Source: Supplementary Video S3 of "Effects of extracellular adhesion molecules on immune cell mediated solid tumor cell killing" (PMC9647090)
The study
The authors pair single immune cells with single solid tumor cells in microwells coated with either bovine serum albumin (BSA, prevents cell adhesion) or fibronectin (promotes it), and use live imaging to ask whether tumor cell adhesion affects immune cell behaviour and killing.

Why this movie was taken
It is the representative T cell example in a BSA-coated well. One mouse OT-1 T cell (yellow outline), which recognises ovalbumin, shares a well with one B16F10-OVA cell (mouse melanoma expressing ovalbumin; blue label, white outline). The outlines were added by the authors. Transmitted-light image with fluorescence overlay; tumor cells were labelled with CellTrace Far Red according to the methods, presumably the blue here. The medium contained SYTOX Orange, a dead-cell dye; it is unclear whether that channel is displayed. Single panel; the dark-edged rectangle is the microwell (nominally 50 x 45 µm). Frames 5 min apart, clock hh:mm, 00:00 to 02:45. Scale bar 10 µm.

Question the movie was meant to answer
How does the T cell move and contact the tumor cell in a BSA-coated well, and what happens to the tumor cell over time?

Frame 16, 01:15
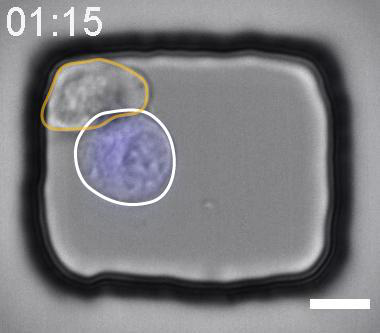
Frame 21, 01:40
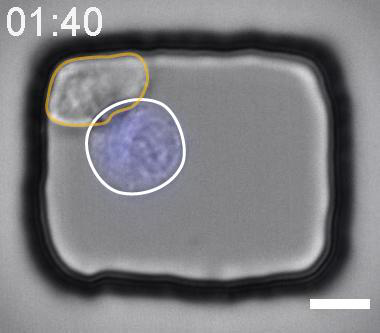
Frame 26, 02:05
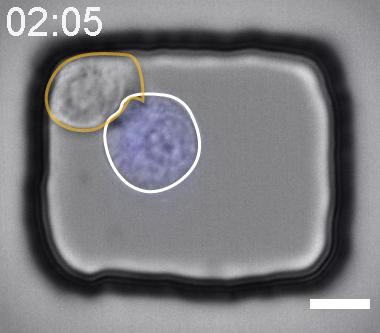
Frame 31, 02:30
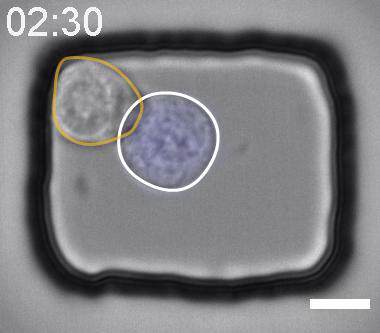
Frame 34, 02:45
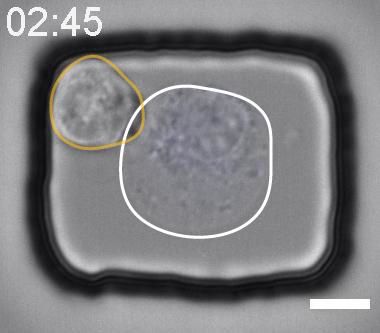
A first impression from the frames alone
The target swells first, then balloons and loses tracer within about ten minutes, without sustained blebbing or shrinkage beforehand. The frames show a round target about 17 µm across at 02:35, slightly larger at 02:40, and about 26 µm across and very pale at 02:45. The notes' intensity estimates put total tracer unchanged at 02:40 and about 40% lower at 02:45, so water entry seems to come before loss of large contents. Classical granzyme or Fas apoptosis would be expected to shrink and bleb the cell first. Inference: lysis driven by perforin or gasdermin pores, or rapid necrosis after a caspase phase hidden in the 5 min gaps. If the larger outline is a spherical balloon, its surface would be about twice as large, more than a bilayer can stretch, so it would have to use folded membrane reserves or added membrane. The alternative is that the dying cell flattens.

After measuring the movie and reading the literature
T cell's cancer target swells and bursts
In one movie, a melanoma cell held by a killer T cell keeps its size for over two and a half hours and then, within 5-10 minutes, becomes a pale ghost about 25 µm wide, a swell-and-burst death already described for killer-cell targets in microwells.

No z-stack, death dye, caspase reporter or target cultured alone exists for this movie, so cause and mechanism are untested. What can be tested is what the pixels show for one cell, in the only T-cell movie on BSA.

That cell does die by abrupt enlargement. It measures 15-17 µm through 02:35, 18.1 µm at 02:40 and 25.1 µm at 02:45. Because the authors drew the outline, I checked the interior: texture and faint blue above background reach its lower edge. No sustained blebbing or shrinkage precedes it in the late frames viewed, although 5 min gaps could hide a short phase. Total tracer changes by 3% at the first step and drops 43% at the second, as the first reader estimated.

The reader's sequence, water entry before content loss, is less secure. Total blue also fell 28% from 02:05 to 02:20, before any swelling, and did not recover. If real, loss came first. But an equal fall, 32%, occurred from 00:20 to 00:30 in a cell that lived two more hours. The overlay cannot separate leakage from a change of height or focus, so the order is left open.

Lytic swelling followed by rupture is the best explanation. A perforin hit is plausible because OT-1 killing of these cells in 3D culture needs perforin, but primary necrosis, secondary necrosis and gasdermin pores cannot be told apart. The 3.3-fold volume and 2.2-fold surface assume a sphere. Flattening alone is less likely, since tracer is lost in the same step, but some cells of other lines do lie flat on BSA, and a ruptured ghost may sag.

None of the 3 other movies repeats it: NK targets either shrink and stain with SYTOX or show no clear death by 01:45, and the T-cell target on fibronectin retracts and keeps most of its tracer. They differ in killer, target or coating, so they neither confirm nor exclude it.

The paper prints the ghost as the last panel of Figure 6A but plots only killing time, and the passages read do not discuss the shape of death. The nearest paper, on NK cells in microwells, already describes abrupt dye loss with rapid swelling and bursting without blebs; CTL secondary necrosis with volume gain is also described. What is left is one example in a new pairing. The finding is real as a description, ordinary as biology, and unproven as to order and mechanism.

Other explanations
(1) Secondary necrosis after a hidden apoptotic phase (a subtype of lytic death). For: CTL secondary necrosis shows a sudden fluorescence drop and volume gain (PMC9043813). Against: no blebbing or shrinkage seen at 5 min sampling. About 35%; no reporter to test it.
(2) Gasdermin pyroptosis (also a subtype). For: smooth swelling before rupture in macrophages (PMC6294780). Against: there, volume rose by at most about 50% then contracted. About 15%; untested.
(3) Flattening or collapse. For: no z-data; Figure 3B counts roughly 8-14% flat cells on BSA in HeLa, PC-3 and A549, and Figure 3A shows one large pale cell on BSA. Against: 43% of tracer is lost in the same step, and the jump takes 5 min. As sole cause about 10%; partial collapse of a ruptured ghost is quite possible.
(4) Drawn outline too large: rejected by texture and blue at the edge, under 3%.
(5) For the 02:05-02:20 dimming only: optical or height change about 50%, leakage about 50%. The early 32% fall in a surviving cell speaks against leakage; the failure to recover speaks for it.
(6) Spontaneous death: swelling deaths were seen in a survival assay in wells (PMC2980494). About 20%.

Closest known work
NEAREST: PMC2980494 (opened), NK cells killing calcein-labelled targets in microwells. Fast loss (over 75%) or a partial drop then slow leakage; abrupt loss came with rapid swelling and bursting and no blebbing; about half of slow deaths blebbed. Same: microwell, tracer readout, swelling and bursting without blebs. Differs: NK cells, other targets, calcein. Left as new: only the T cell/B16F10-OVA pairing, n = 1.
PMC9043813 (opened): human CTL on NALM6, primary and secondary necrosis; the latter with sudden fluorescence drop and increased volume. Differs: leukaemia target, caspase reporter.
PMC8410835 (opened): OT-1 on B16F10/OVA, perforin-dependent, transient sublethal calcium entry and nuclear leakage, mean lag 1.8 h. Same pair; ballooning not described in the passages read.
PMC6294780 (opened): pyroptotic macrophages swell up to 50% over about 13 min before rupture. Similar order; other cell and trigger.
PMC8323222 (opened): NK necrotic killing with leakage, large blebs and rupture; short adherence favoured it. Differs: epithelial targets, blebs.

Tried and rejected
My first version called early leakage before swelling 'probable' on a fit of frames 8-26. A scan of all 2- and 3-frame changes found an equal fall (-32%, 00:20 to 00:30) in the surviving cell, so that claim is withdrawn to undecided. Exact timing of T-cell rounding as a marker was also weakened, because the T cell was fairly round at frames 4-10. A threshold mask of blue underestimates frame 34, replaced by a radial outline. Edge boxes contaminated by the outline and scale bar were replaced by masked shells. Saturation, outline error and a displayed SYTOX signal were rejected.

